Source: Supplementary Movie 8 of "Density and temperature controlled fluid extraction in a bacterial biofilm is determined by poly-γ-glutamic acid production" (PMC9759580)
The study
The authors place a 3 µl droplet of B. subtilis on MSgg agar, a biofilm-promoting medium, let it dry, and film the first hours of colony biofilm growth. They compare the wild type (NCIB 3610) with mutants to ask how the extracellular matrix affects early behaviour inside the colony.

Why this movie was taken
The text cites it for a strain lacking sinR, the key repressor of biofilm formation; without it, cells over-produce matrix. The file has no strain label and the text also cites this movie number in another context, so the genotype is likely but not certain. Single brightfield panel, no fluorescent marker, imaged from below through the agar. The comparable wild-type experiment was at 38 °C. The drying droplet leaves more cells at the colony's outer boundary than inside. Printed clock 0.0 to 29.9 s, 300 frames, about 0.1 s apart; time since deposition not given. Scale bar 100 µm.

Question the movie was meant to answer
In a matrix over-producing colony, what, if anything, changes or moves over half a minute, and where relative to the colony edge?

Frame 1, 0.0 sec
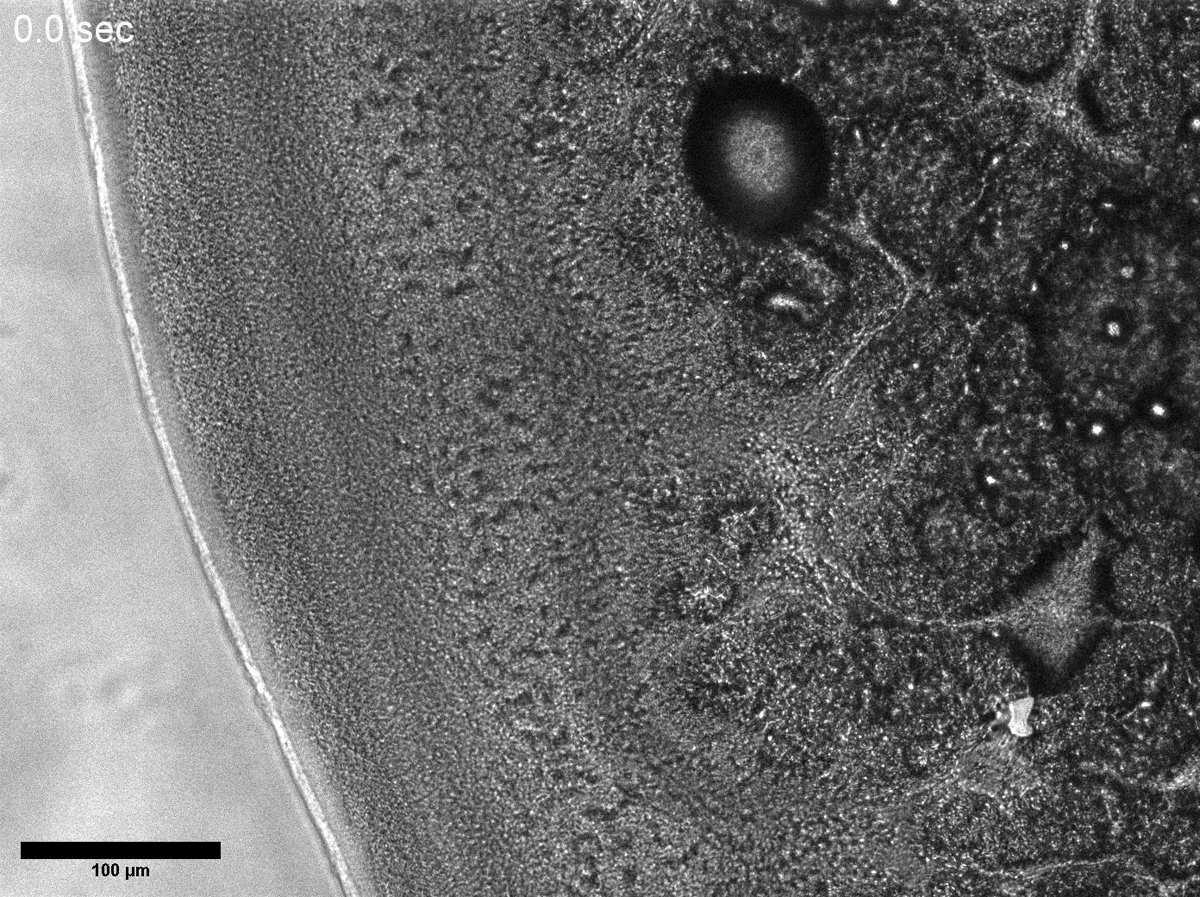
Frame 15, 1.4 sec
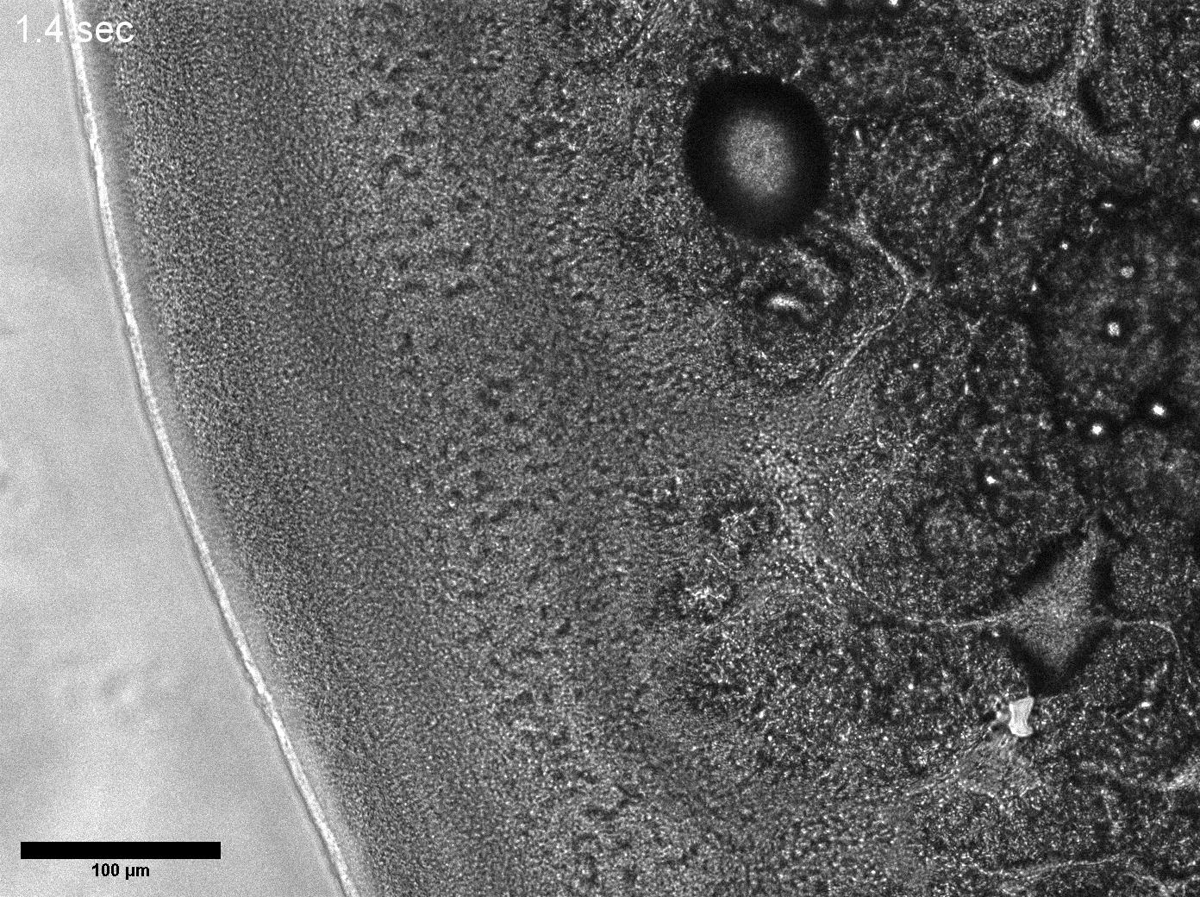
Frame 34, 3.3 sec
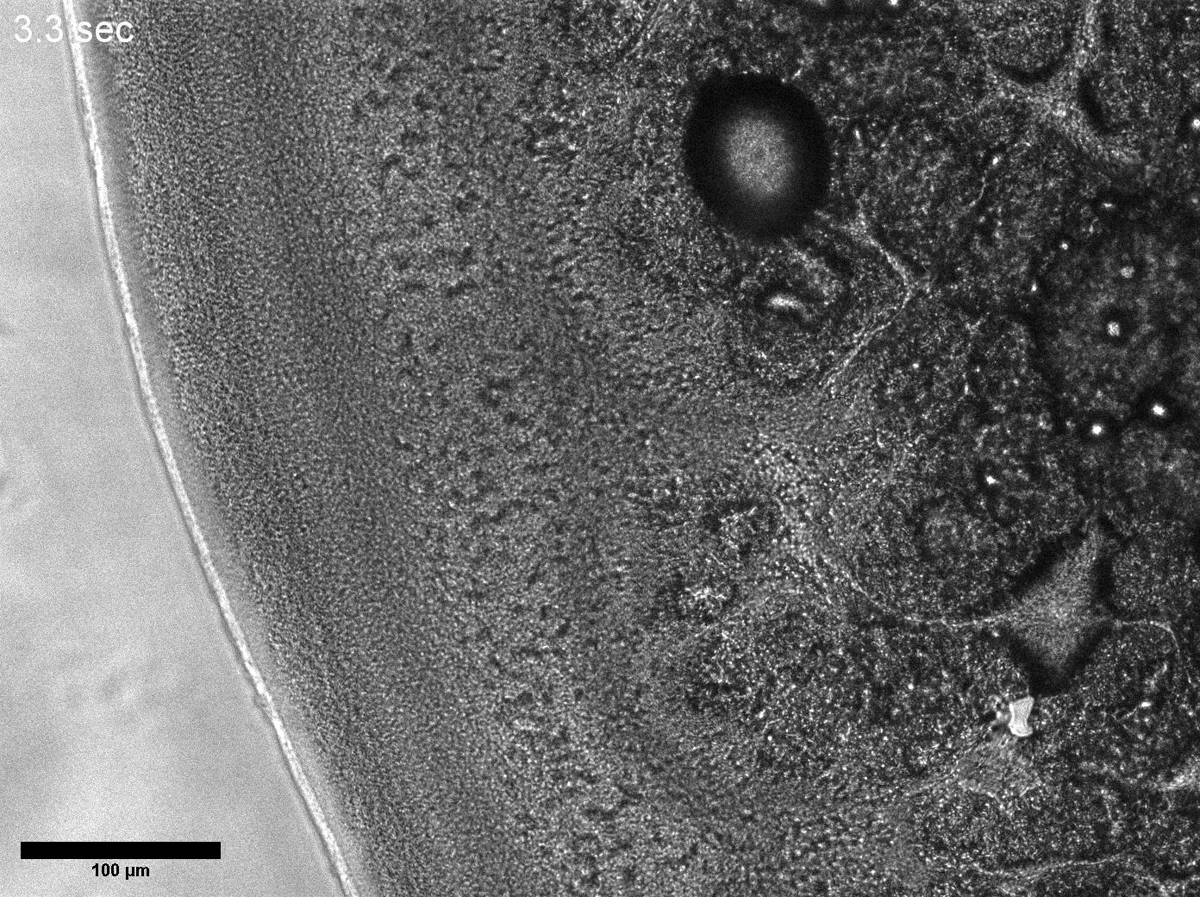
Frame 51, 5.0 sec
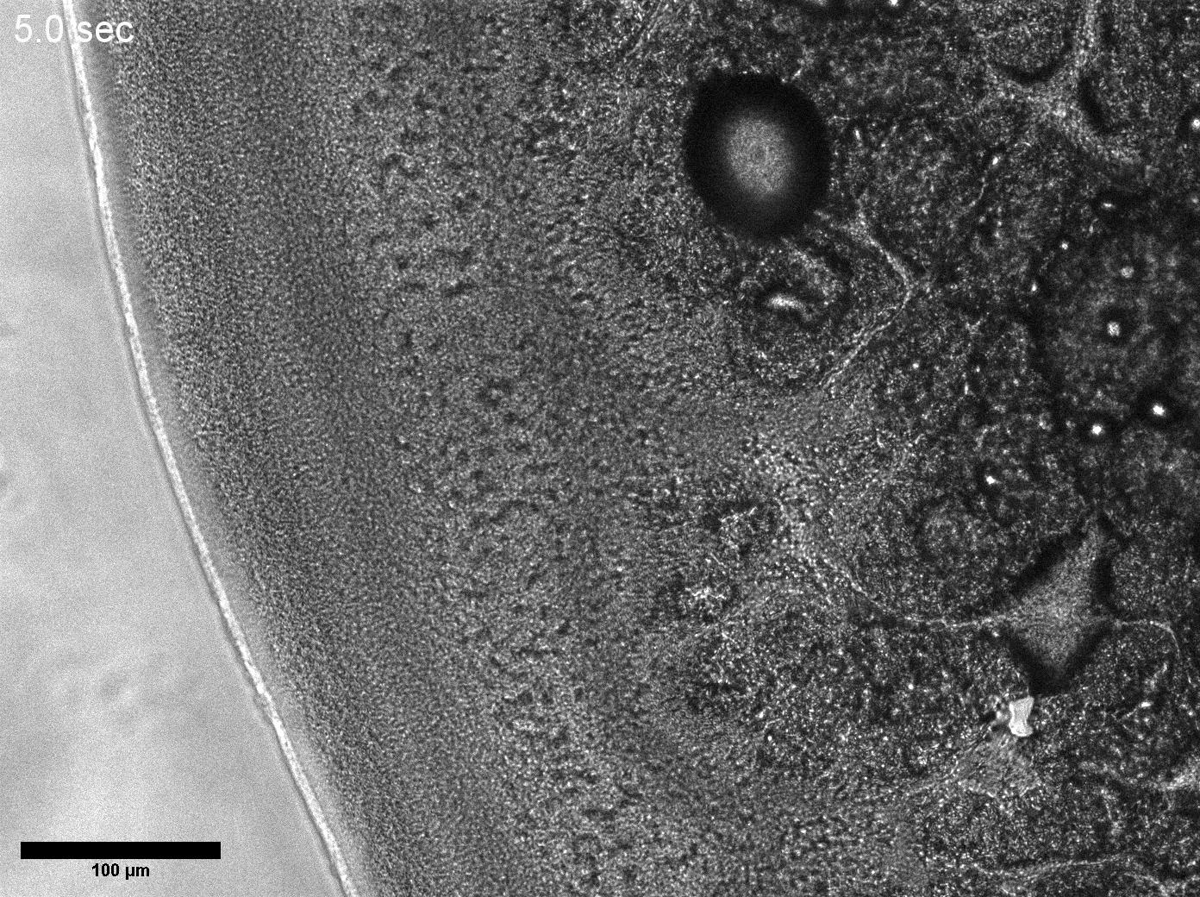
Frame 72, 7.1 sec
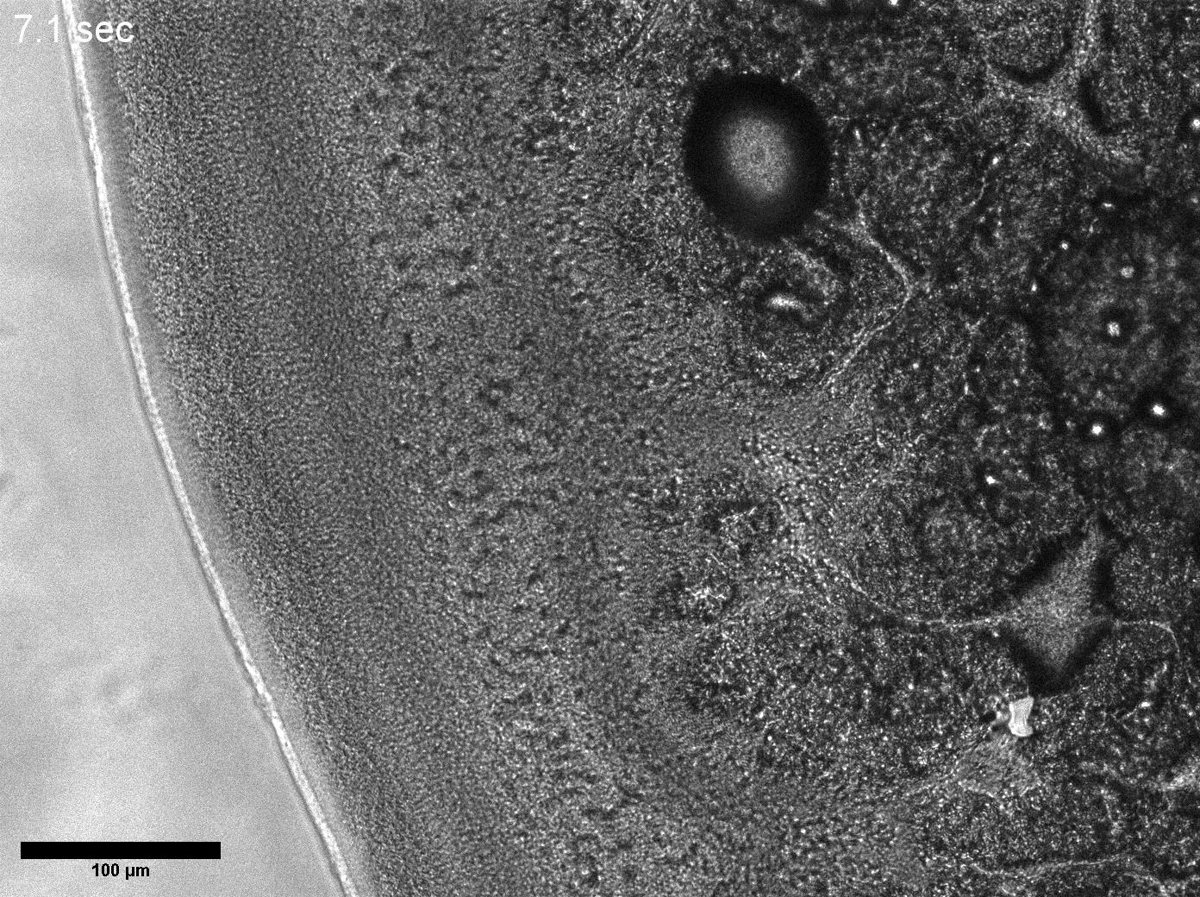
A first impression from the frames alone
The interior is arranged like a wet foam, with rounded domains, thin seams and inward-curving junction pockets. The frames show several rounded domains meeting at bright seams, and at least two junctions with concave sides and drawn-out corners. Notes measured slow texture change in seams and pocket but almost none in adjacent domains. Inference: capillary suction or matrix tension may organise liquid into connected channels between bound clumps, as in junctions of a foam. Such a network could carry water, nutrients or loose cells hours before mature wrinkles and channels. The pocket could instead be a tear held open by tension.

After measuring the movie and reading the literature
Material creeps along seams between still clumps
In one young Bacillus colony, probably a matrix over-producer, motionless clumps are separated by thin seams and star-shaped pockets in which fine texture creeps steadily, outward in 10 of 14 measured places, and a related movie suggests these gaps are left over from how the clumps landed rather than shaped like a foam.

First, the limits: the flow rests on one movie of one colony of likely, not certain, genotype. No dye or bead marks the liquid, heights and angles are unmeasured, and a flux balance along the main seam failed.

The layout the first reader described is real. Rounded, still domains are separated by bright seams that meet in concave pockets. All 5 seam or pocket areas sampled fluctuate persistently (autocorrelation 0.70-0.87), whereas 3 of 3 domains barely do (0.01-0.19) and bare agar does not. Drift is at most 0.22 px.

The texture in the seams also moves in a steady direction. It is outward in 10 of 14 measured regions, clearly so beside the pocket (41 of 41 vectors, about 0.28 µm/s), in the bottom seam (73 of 73) and at the wide mouth (99% of 184), and barely so in two others. Four regions run inward: the upper V seam and three of four parts of the upper Y network, which leaves the frame at the top. Beyond 420 µm only 22% of vectors are outward. Halves of the movie agree (0.67 and 0.79), and injected motion was recovered 10-20% low. The large pocket joins the rim at only 1 of 4 thresholds, so its connection is inferred.

The foam analogy is weaker. In Movie 9, the sinR time-lapse, clumps and gaps exist at 0 min. Gaps at 177-207 min lie wholly inside those at 90 min and 84-88% inside those at 0 min, against 31% by chance; at 147 min it is 74%. Deposition followed by growth is the simplest origin, and packed clumps leave concave gaps without suction. This is carried over from another colony, so capillary shaping is less likely, not excluded. A tear fits poorly with gaps that are remnants of larger ones.

Movies 2 and 13, wild type and epsA-O, show no seams, but their drift was not measured in a matched way.

The paper describes fluid moving inward, swimming within it and shorter travel in sinR. It mentions fingers, aggregates and local fluid patches, but not a seam network or outward drift. Channels in colonies are known: Pseudomonas canals, the nearest paper opened, run about a thousandfold faster by surface-tension gradients, and mature E. coli colonies have channels of similar width (abstract). What remains new is slow, mostly outward motion between clumps of an early colony, seen once. Squeezing by clumps, suction at the rim and collective swimming all remain open as its cause.

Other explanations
GEOMETRY. 1) Capillary, foam-like shaping: for, concave pocket sides and dark rims consistent with a sloping liquid surface (inference); against, concave gaps already exist at 0 min, and packed bulging clumps leave such gaps anyway. Angles and heights unmeasured, so not refuted: 0.2 as main cause. 2) Tear held open by tension: for, pointed corners; against, late gaps are remnants of earlier, larger ones in Movie 9: 0.05. 3) Solid ridges or agar cracks: against, texture moves: 0.05. 
ARTEFACT. Drift, focus or compression: against, still domains beside moving seams and the injection control: 0.03. 
DRIVER (none tested). a) Swelling clumps squeeze liquid out, 0.25: fits outward motion and closing gaps; area loss here is near scatter. b) Suction or evaporation at the rim, 0.25: fits outward motion; does not explain the inward upper network. c) Swimming cells aligned by narrow channels, with local circulation, 0.35: fits mixed directions (4 of 14 inward) and the unconserved flux. d) Surfactant gradients, 0.15: speeds are about a thousandfold below Pseudomonas canals.

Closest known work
Nearest paper opened: PMC9633063 (passages), open canals in Pseudomonas colonies moving cells and vesicles at up to 450 µm/s by surface-tension gradients. Same: directed motion in channels inside a colony. Differs: species, about a thousandfold faster, canals arise by shear banding. It also states that passive transport by osmosis or evaporation runs at about 0.1-10 µm/s, citing Wilking 2013 and Wu and Berg 2012 (not opened); our speeds fall in or just below that range. 
Abstract only: PMC7490401, about 10 µm channels in mature E. coli colonies take up nutrients; same width scale, different species and age. PMC6470179, swimmers circulate around sessile colonies at about 30 µm/s. PMC9273218, bacilli swim in biofilm matrix and can leave a transient vascular network. PMC4613199, surface film flow on a B. subtilis swarm. A foam or Plateau-border search found no colony paper. 
Left as new: slow directed motion in seams between clumps of an early B. subtilis colony, largely opposite to the paper's inward front, in one movie.

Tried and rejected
Activity normalised by static contrast under-rated seams and produced false islands; replaced by autocorrelation. Counting domains failed because still areas merged into one, so no foam statistics were obtained. Velocity with 32 px windows gave the same outward direction in seam, mouth and bottom seam but blurred them, and showed mixed directions in the Y. Flux balance along the main seam failed: blurred widths may explain it, but local circulation or exchange with other depths may too. Gap solidity in Movie 9 (median 0.82 rising to 0.91) does not show concavity increasing and is dominated by tiny gaps. Pocket shrinkage is within scatter. The comparison of drift with Movies 2 and 13 is unmatched and is no longer used as evidence.

